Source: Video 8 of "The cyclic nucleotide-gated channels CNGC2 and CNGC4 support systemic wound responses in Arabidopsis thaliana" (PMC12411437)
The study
The authors crush a leaf or the main root of Arabidopsis plants with tweezers and test, in mutants of the cyclic nucleotide-gated channel (CNGC) family, how defence genes and calcium respond in undamaged parts of the plant.

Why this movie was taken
It is the leaf-wounding recording for the cngc4-1 mutant, to be compared with wild type and other mutants. A whole plant about 2 weeks old, grown on gel medium, expresses the calcium sensor GCaMP3 throughout (green, brighter when calcium rises; colour bar from low to high calcium). One leaf is crushed with tweezers; the supplement does not say which leaf, and the exact wounding time is not given, although the methods say recording began 1 min before wounding. Single-panel widefield fluorescence view, one image every 2 s, printed clock in min:s from 00:00 to 04:58. Scale bar 1000 µm. This reporter line is dim, and brightness was raised linearly for display.

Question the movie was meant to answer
In a cngc4-1 plant, does calcium change after one leaf is wounded, and if so where, when and for how long?

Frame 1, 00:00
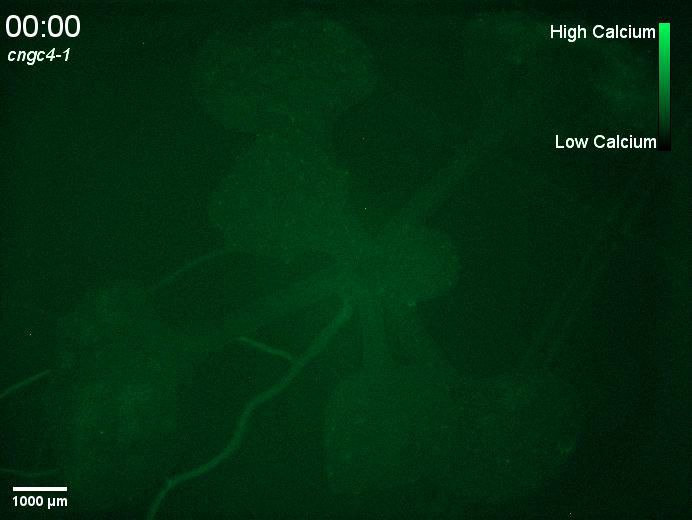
This plant is a rosette of leaves joined by petioles to a short central shoot, with a main root and laterals running from that hub, and veins linking every organ. In wild-type Arabidopsis, other work shows that crushing a leaf releases glutamate and disturbs xylem pressure. Glutamate receptor-like channels (GLR3.3, GLR3.6) then help carry electrical and calcium signals through the vasculature, reaching connected leaves within a minute or two and switching on jasmonate defences there. CNGC4 is a plasma-membrane subunit that, with CNGC2, is reported to form a calcium channel in immune signalling. The experiment asks whether the wound signal can still start, travel and fade without normal CNGC4.

The plant now appears to be at rest, as expected if wounding comes about a minute in. GCaMP3 is uniformly dim in the blades and petioles, with no bright veins, no spreading front and no obvious crush site. The main root and its laterals stand out more sharply than the leaves, but this probably reflects reporter level, tissue thickness or focus rather than higher calcium, since a single-wavelength sensor cannot compare organs in absolute terms. The faint patchiness in the leaf lying near the root is likewise only a baseline. Later changes must be judged within each organ against this state.

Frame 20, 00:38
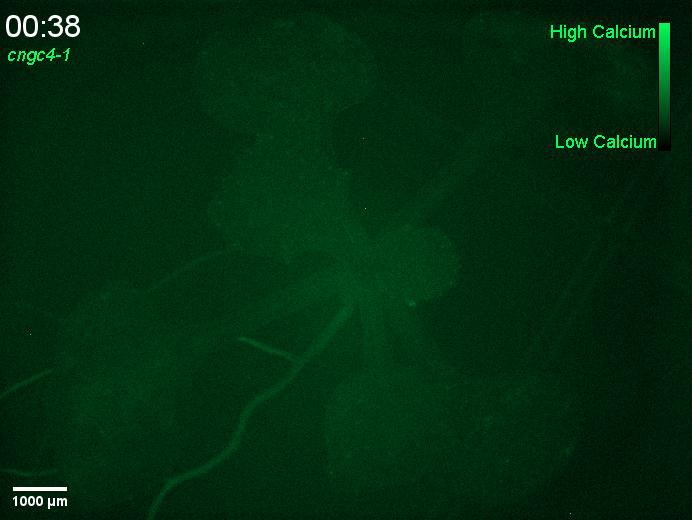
The plant is still at rest, with no detectable calcium rise in any organ over these 38 seconds. GCaMP3 stays at its dim starting level in the blades, petioles, central shoot and roots. No vein brightens, no front leaves any leaf, and no blade is visibly crushed or displaced, which fits wounding at about one minute. The faint patchiness in the leaf near the root has smoothed out slightly, but without a spatial pattern that would suggest falling calcium; slight bleaching or video compression is more likely.

This steady baseline shows that the mutant has no spontaneous calcium waves large enough to register here, so an organ-wide rise after the crush could reasonably be attributed to the wound. It says nothing yet about whether CNGC4 is needed, because its role would be tested only once damage opens calcium-entry pathways. Small or single-cell fluctuations could also go unseen with this dim reporter.

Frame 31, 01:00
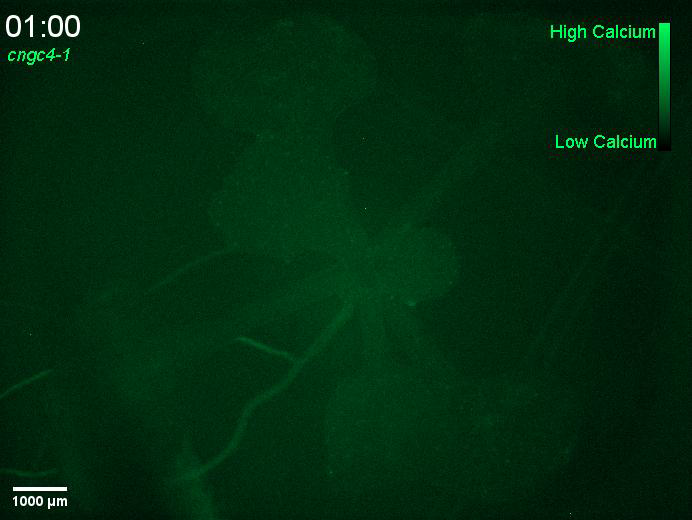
The plant is about to be wounded, or is just being wounded, at the leaf beside the main root, which is therefore very probably the crush target. Between 00:56 and 01:00 this blade, unchanged until then, loses much of its outline behind a dark shape. A blurred, brighter strip also crosses the lower main root and hides its end. Both are most likely the tweezers arriving out of focus, so the dimmer blade does not show falling calcium and the strip is not a root calcium rise.

GCaMP3 has not visibly risen anywhere: the target leaf's petiole, the central shoot, the other leaves and the exposed root all keep their resting signal. If cells are already being crushed, their contents and the pressure change have had at most a few seconds to act, so this silence says nothing yet about CNGC4. The tweezers could also mask a local rise. The target's petiole and the shoot hub are the first unobstructed places where a spreading signal should appear.

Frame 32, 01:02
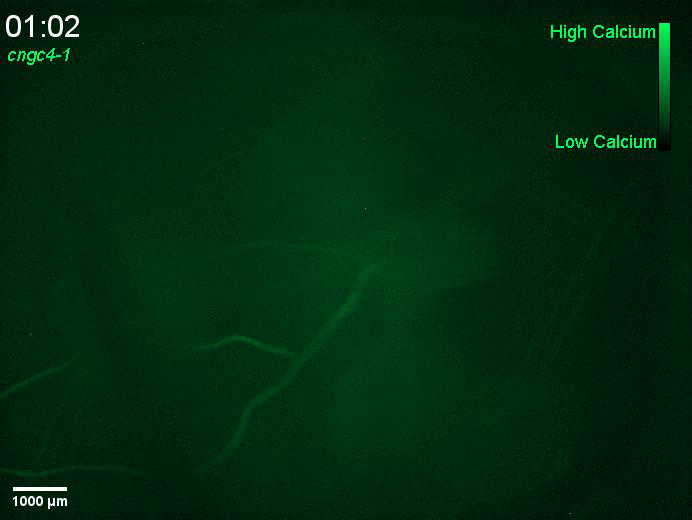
The plant is now being physically handled, and the crush is probably happening at about this moment. Within 2 s the whole rosette blurs while the main root and its laterals stay sharp, so the shoot has most likely been pulled up off the gel by the tweezers, leaving the roots anchored. The leaf beside the main root no longer covers the laterals. Their farther stretches and the top of the main root are newly exposed, not newly active, which strengthens the case that this leaf is the one gripped.

GCaMP3 shows no clear calcium rise. The roots keep about their resting signal, and the diffuse glow over the shoot is out-of-focus light, so leaf calcium cannot be read until the rosette settles. Lifting also bends petioles and the root–shoot junction, and touch or bending alone can raise calcium in Arabidopsis, so a later signal at the hub might not come purely from the crush.

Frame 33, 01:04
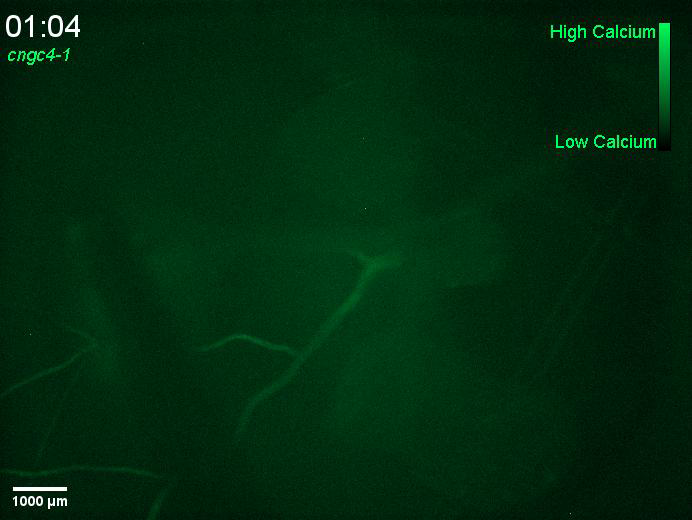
The plant is still being handled, and no wound-induced calcium rise can yet be identified. The root-shoot junction and the bases of one or two attached organs look sharper than 2 s ago, but they have mainly shifted back toward focus, so their apparent GCaMP3 gain is not good evidence of calcium arriving at the hub. The blades remain blurred, so the shoot has not settled on the gel.

A dark band, most likely the tweezers, now lies beside the root system and interrupts the lower main root, which reappears beyond it. That gap is masking, not falling calcium. The hazy patch over the farther laterals is probably tweezer glare or out-of-focus tissue, because the laterals themselves keep their resting signal.

If the crush has happened, wound cues would have had only a few seconds to enter the veins. A missing distant response is therefore uninformative about CNGC4, and a local one could be hidden.

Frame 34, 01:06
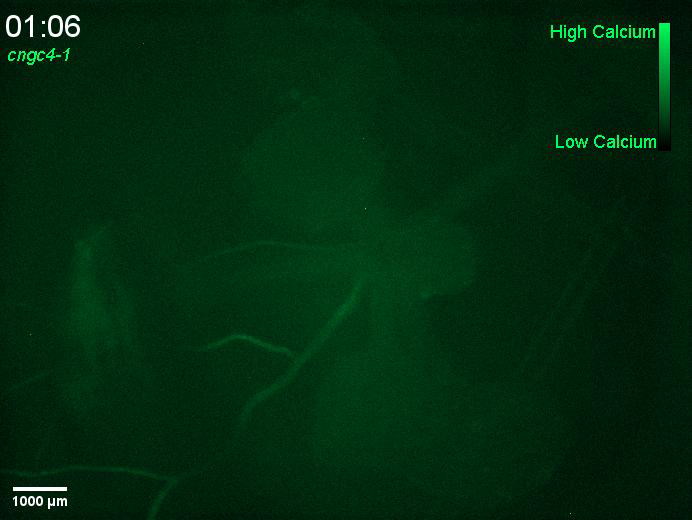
The shoot is settling back toward the gel, and no calcium rise can yet be separated from that movement. Several blades regain faint outlines around the hub at once, as expected from refocusing, whereas a wound signal should spread outward from one organ. The exposed main root and its nearest lateral keep their resting GCaMP3 signal.

A thin, curved strand again runs about 3 mm from the hub toward the handled area. Its outer part was already visible at rest, emerging from beneath a neighbouring leaf with the same curve, so it is most likely a thin root that the moving leaves have uncovered. It carries no new calcium signal.

The streaky patch over the farther laterals has sharpened and now hides them, so it lies above the roots: tweezers, gripped leaf tissue or both. Its brightness cannot be read as calcium while it is out of focus, and the crush itself remains unseen.

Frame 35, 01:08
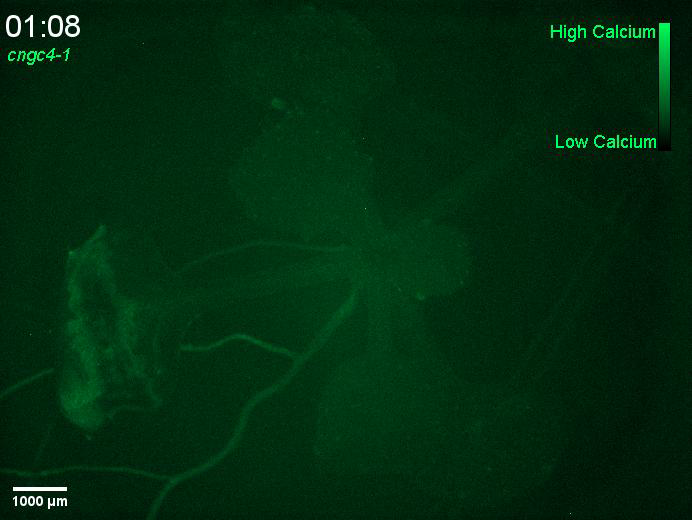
The crushed leaf is now revealed, and its surviving cells are probably flooding with calcium. As the shoot returns to focus, the blade beside the main root lies crumpled over the laterals, still joined to the hub by its petiole.

GCaMP3 is brighter along its ragged margins and at one end than in any intact blade, or in this leaf at rest. Torn membranes and released glutamate would let calcium into cells bordering the wound, while the darker middle may be ruptured tissue that has lost its sensor. Folding stacks tissue and would also brighten it, so only later change can separate the two. A small bright knob on the edge of an unwounded blade, just beyond the leaf next to the hub, is likewise more easily explained as a margin folded over during handling than as local calcium entry.

No signal has visibly left the leaf: its petiole, the hub, the other leaves, the thin curved root and the now continuous main root stay near rest. A local response, if confirmed, would mean calcium entry at the wound does not strictly need CNGC4.

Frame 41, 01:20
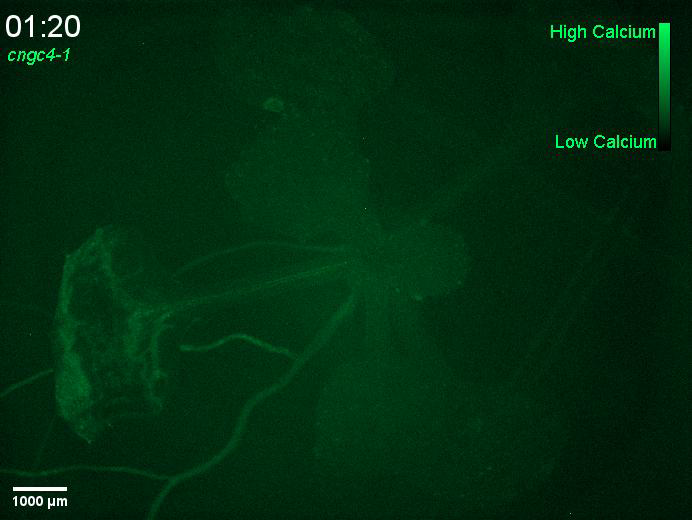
The crushed leaf may now be passing a calcium signal into its petiole, although settling of the leaf explains much of the change. From about 01:12 the petiole sharpens beside the blade, and by 01:18–01:20 a thin, brighter strand runs its roughly 3.5 mm to the hub. GCaMP3 rising along the vein in that order and time would fit a vascular signal; in wild type, such signals are reported at up to about 1 mm/s. But the petiole also narrows from a broad haze to fine lines, as expected from tissue dropping into focus from the blade end, so continued brightening or passage beyond the hub is needed to decide.

The damaged blade relaxes slightly, and its brightest end dims rather than gaining signal. That fits unfolding, a fading local response or sensor leaking from torn cells. The hub, intact leaves and roots stay near rest, so no systemic calcium response is detectable yet, at most about 20 s after the crush.

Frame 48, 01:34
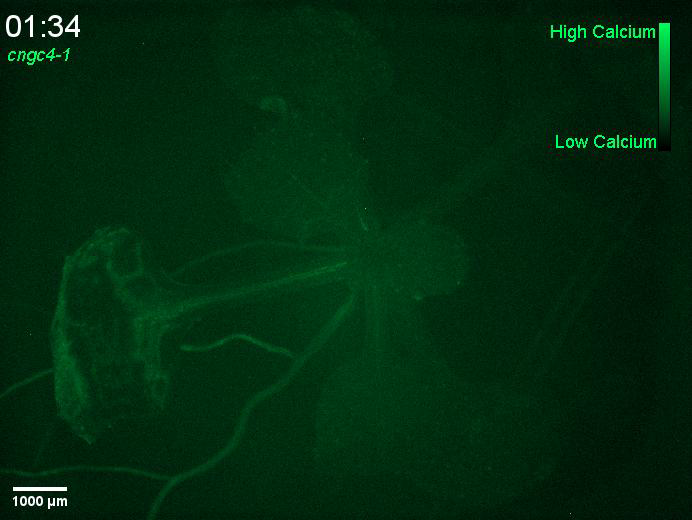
A calcium signal has now probably travelled down the wounded leaf's petiole and begun to cross the hub. The petiole's GCaMP3 signal strengthens, most clearly by 01:28 as a bright vein-like strand in its half nearest the hub, while the blade end grows broader as well as brighter. Refocusing would be expected to sharpen it further rather than broaden it, so settling alone now explains less.

From about 01:28-01:30 a short streak appears across the hub, beside the base of an unwounded leaf. It lies next to that leaf's midvein rather than in line with it, so it may belong to a neighbouring petiole. By 01:34 the leaf's own midvein and one basal lateral vein are faintly visible. This would be the first systemic response, roughly 30 s after the crush, suggesting vascular spread can start without normal CNGC4. The petiole of another leaf, on the root side of the hub, begins to brighten along its centre at about the same time, so the cue may be leaving the hub in more than one direction.

The main root and laterals stay near rest. The crushed blade keeps unfolding, so its patchy changes remain hard to read as calcium.

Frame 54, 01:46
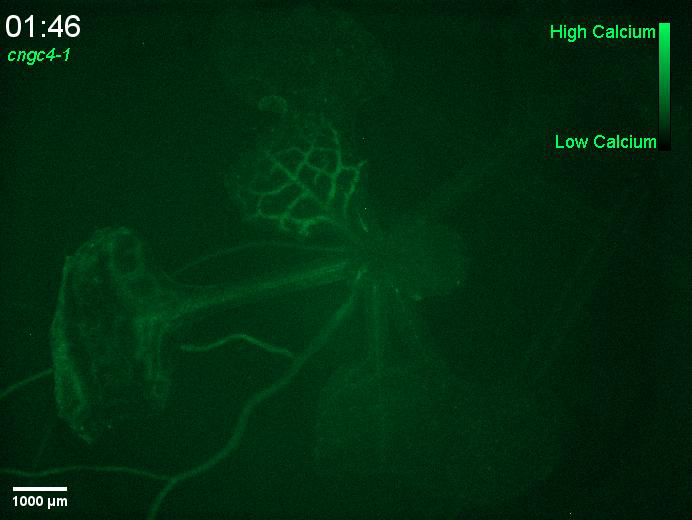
An unwounded leaf across the hub is now mounting a clear systemic calcium response, about 40 s after the probable crush. GCaMP3 rises first in its midvein and a basal lateral vein, then by 01:38-01:42 in the other laterals. By 01:46 the looping network is bright through much of the blade, while the far margin lags. The outline stays put and nearby roots look unchanged, so refocusing cannot explain this.

The tissue between veins remains dim, so the response is confined to cells in or around the veins. A pressure change or glutamate delivered through the xylem, opening GLR channels there, is a plausible cause known from wild type. Normal CNGC4 is thus not strictly required for spread between leaves, although speed and amplitude still need comparison.

A second unwounded leaf is starting too. The petiole on the root side of the hub keeps brightening, and by about 01:44-01:46 its midvein and a basal vein show faintly in the blade, so the cue is reaching both leaves within seconds of each other.

In the wounded petiole the signal keeps rising and broadens from the vein-like strand across the petiole, suggesting that cells around the vein are joining in. A short streak brightens near the root–shoot junction from about 01:42. No third blade shows veins, and the main root remains near rest.

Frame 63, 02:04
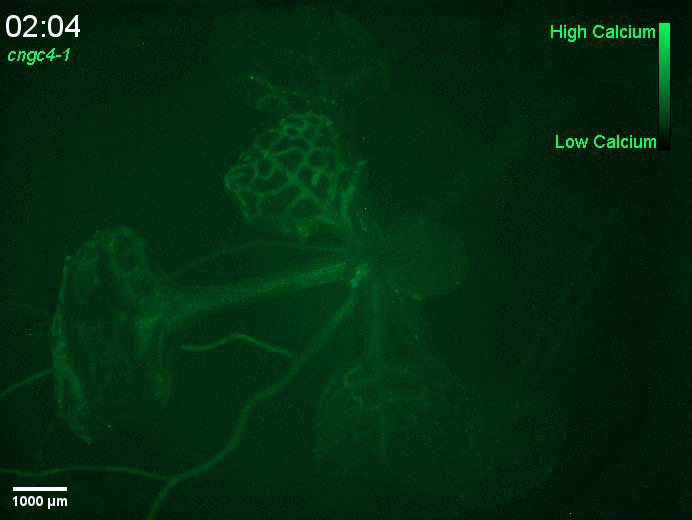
The systemic response is building in a second unwounded leaf and reaching a third, so the wound cue spreads to several organs at different rates. In the second leaf, on the root side of the hub, GCaMP3 rises along the already bright petiole and midvein, then in a basal lateral vein by 01:48–01:52, and by 02:04 in further looping laterals. It started within several seconds of the first leaf, but climbs more slowly, reaching half its maximum about 20 s later, and stays weaker. That could mean the cue arrives diluted through a less direct vascular link, as known from wild type, though leaf age or focus could also contribute.

In the first leaf, calcium reaches the far margin by about 01:56–02:00, crossing the last 0.5–1 mm in 10–15 s, while some veins near its base fade by 02:04. The signal is thus a travelling, transient rise, slower in minor veins.

The root–shoot junction streak strengthens to its maximum at about 02:00-02:06, and the wounded petiole is still brightening. A faint beaded line beyond the first leaf, from about 01:54–01:58, may be a vein of a third organ. The main root beyond the junction shows no clear rise.

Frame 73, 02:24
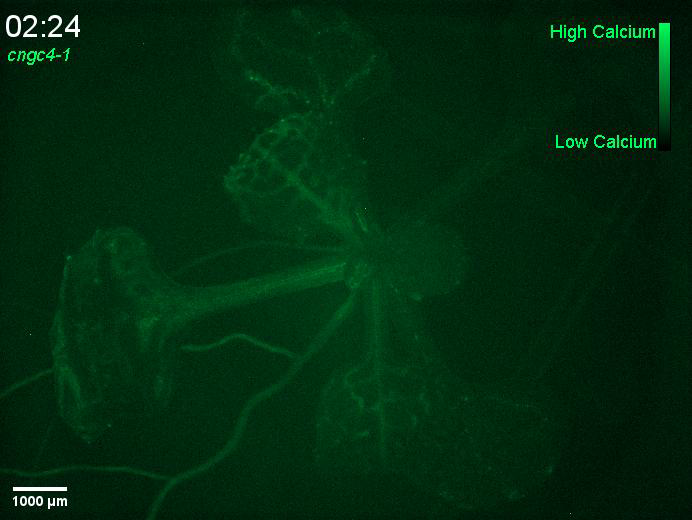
The wound response is now shifting outward: calcium is being cleared from the first leaf to respond while it rises in others. In that leaf, GCaMP3 fades first in the basal lateral veins, by about 02:10–02:14, then through the far network, leaving by 02:24 mainly the midvein and part of the tip. Decay thus roughly follows the order of arrival, with many veins elevated for about 30–40 s. Calcium pumps and exchangers probably return the ion to the apoplast, vacuole and ER, so recovery can at least begin without normal CNGC4.

The beaded line beyond it is confirmed as a vein of a third organ: a second basal branch lights up by 02:10–02:14, and by 02:24 its midvein and parts of its outer loops are visible as well. In the second leaf, signal moves from basal veins to scattered outer segments. From about 02:05, specks along a neighbouring blade's margin and midvein begin to mark a fourth, weaker response.

The junction streak widens into a small ring and fades, so it may be a tiny young leaf or the vascular junction itself. The wounded petiole approaches its brightest level, now across its full width, perhaps because damage cues keep arriving. The main root still shows no clear rise.

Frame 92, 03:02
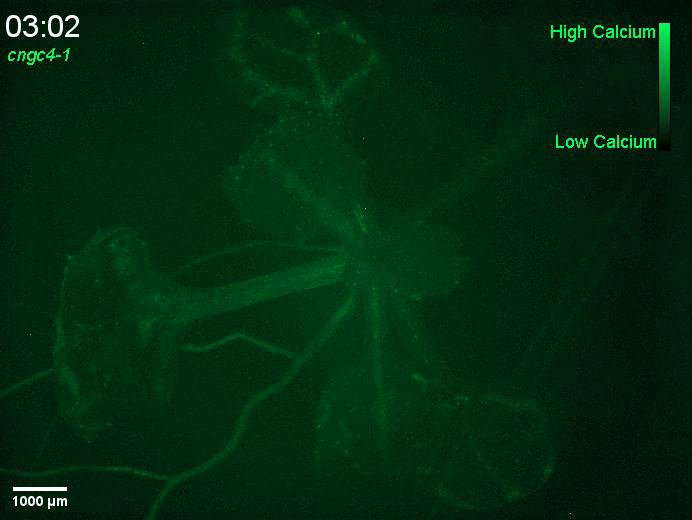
The systemic vein response is ending in the leaf that answered first while it peaks in later organs, so calcium passes through the rosette as a staggered transient. In the first leaf, GCaMP3 fades from the far network between 02:30 and 02:44, then from the midvein, leaving by 03:02 a faint trace and marginal specks. From onset to near rest took roughly 80–90 s, so calcium clearance can run almost to completion in these veins without normal CNGC4.

The third organ peaks at about 02:40–02:50 in its midvein and a few large closed loops, and the neighbouring blade's specks join into a similar simple loop with a midvein, confirming a fourth response. Few loops, smooth margins and positions on opposite sides of the hub suggest that these two are the cotyledons. If so, the younger true leaves answered first. The second leaf's scattered segments persist until about 02:50, then fade, but its petiole and midvein stay bright.

The wounded petiole declines slowly from its maximum, and the petiole of another leaf across the hub brightens slightly. One lateral root that emerges farther down the main root, near the crushed blade, also begins to brighten toward its base from about 02:20–02:40. The main root beside it does not change, so a local trigger, such as cues leaking from the crushed leaf onto the gel, is as plausible as a signal arriving through the root.

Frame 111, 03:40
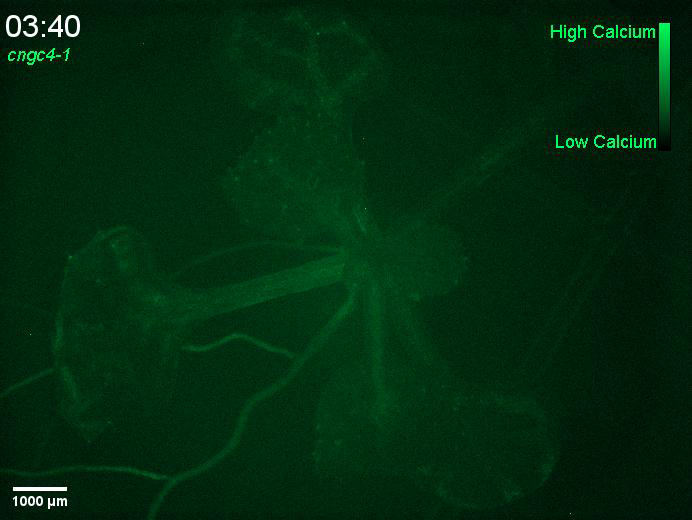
The rosette's vein networks are now recovering, with calcium clearance overtaking entry even in the organs that responded late. In the third organ, probably a cotyledon, GCaMP3 still outlines the midvein and looping veins at 03:14, then fades gradually, leaving a weak, blurred network by 03:40. It has stayed elevated for about 100 s since its first vein lit up, longer than the first leaf, perhaps because the cue arrives more weakly and spreads out in time. The first leaf's last midvein trace is lost by about 03:28. In the fourth organ, the short basal segment fades by 03:14 and the marginal loop weakens more slowly.

The main root keeps a similar signal throughout, so bleaching alone cannot explain the veins' fading. Pumps and exchangers probably remove the calcium as channels close. No further blade responds and no second vein wave appears.

One lateral root responds late: its GCaMP3 climbs to a maximum at about 03:28–03:40, strongest next to the main root, and its total signal grows by about 70%, so sharper focus alone is unlikely. The main root stays flat, which leaves the trigger open.

Petioles keep calcium longest. The wounded one fades slowly, brightest toward the hub, but the second leaf's petiole and midvein also hold their signal, and the petiole across the hub is still brightening. Persistence is therefore not peculiar to the damaged leaf, although slow settling could contribute.

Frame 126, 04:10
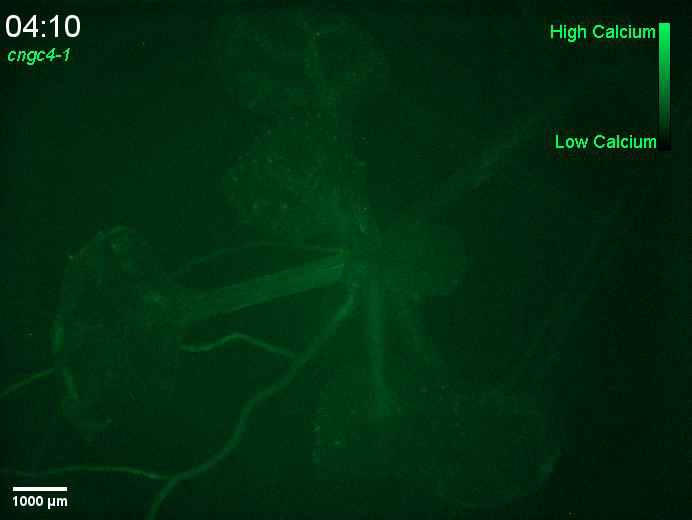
The rosette's vein networks are close to rest again, about three minutes after the probable crush, but several other sites are not. In the third organ, GCaMP3 loses the rest of its looping network gradually, leaving a broken midvein trace and part of one distal loop by 04:10. The fourth organ's marginal loop thins to scattered specks. No vein network brightens again, so the wound appears to have set off one staggered round of vascular signalling rather than repeated waves.

The first leaf starts to change again on a smaller scale: some specks have been present since its veins faded and stay constant, but a few others strengthen from about 03:40–03:56 and widen by 04:10. The constant ones may be trichome bases or cells with more reporter, whereas the growing ones suggest slow calcium rises in small cell groups, unless the blade is tilting into focus.

The wounded petiole dims only slightly and stays brightest near the hub, while the second leaf's petiole and midvein remain raised. The crushed blade's folded end fades and parts of its torn margin persist. The late-responding lateral root is past its peak and fading, and the main root is unchanged. Vein recovery is therefore nearly complete in distant blades without normal CNGC4, but slower in petioles.

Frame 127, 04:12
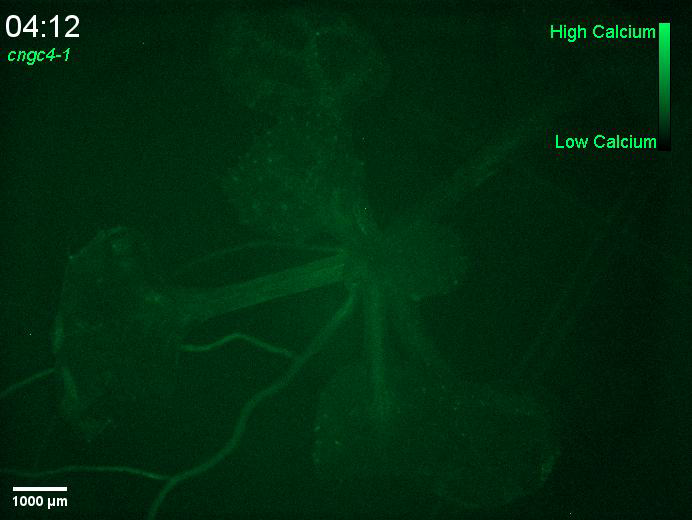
The rosette continues its slow recovery, and no new calcium event can be identified in these 2 s. GCaMP3 looks slightly weaker in every organ at once, including ones that responded at different times. The blank gel darkens by the same amount, so this is a change in the imaging or display rather than a synchronous burst of calcium pumping. Measured against its own surroundings, the third organ's midvein remnant is unchanged, so its last clearance is still under way.

The wounded petiole still stands out toward the hub, the second leaf's petiole and midvein stay raised, and the crushed blade keeps its patchy margin, with no fresh signal leaving any of them. The specks in the first leaf keep their contrast. The roots dim only as the background does. The plant thus shows no sign of a second vascular wave, and vein recovery in distant blades still appears nearly complete without normal CNGC4.

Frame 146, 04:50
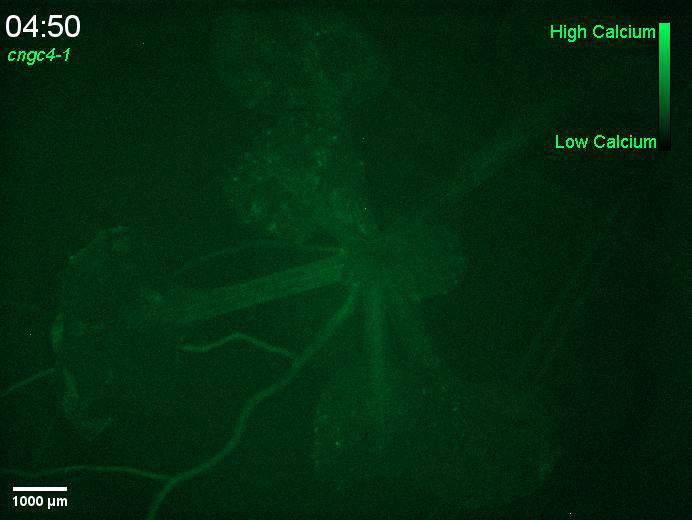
The first leaf to respond may be in a second, weaker calcium phase while the vein networks of the rosette finish recovering. The specks that had begun to grow keep strengthening, others join them from about 04:24–04:32, and by 04:50 several have widened into small patches near the margin and in the half nearest the hub. They arise scattered and at different times, without an advancing front and without the vein network relighting, so this probably reflects clusters of cells around trichome bases or in the lamina rather than another vascular wave. Oscillating calcium release or late-arriving damage cues could drive it. A slight tilt of the blade bringing its surface into focus remains possible, although its outline and neighbouring organs barely shift. The brightness of the whole field dips and partly recovers over these seconds, but the patches gain contrast against their immediate surroundings, so that cannot create them.

Elsewhere, GCaMP3 fades further from the third organ's midvein and slightly from the wounded petiole, and the late lateral root falls back toward its earlier level. The main root stays steady and the second leaf's petiole remains bright. Clearance of the vein-network signal thus still looks nearly complete without normal CNGC4.

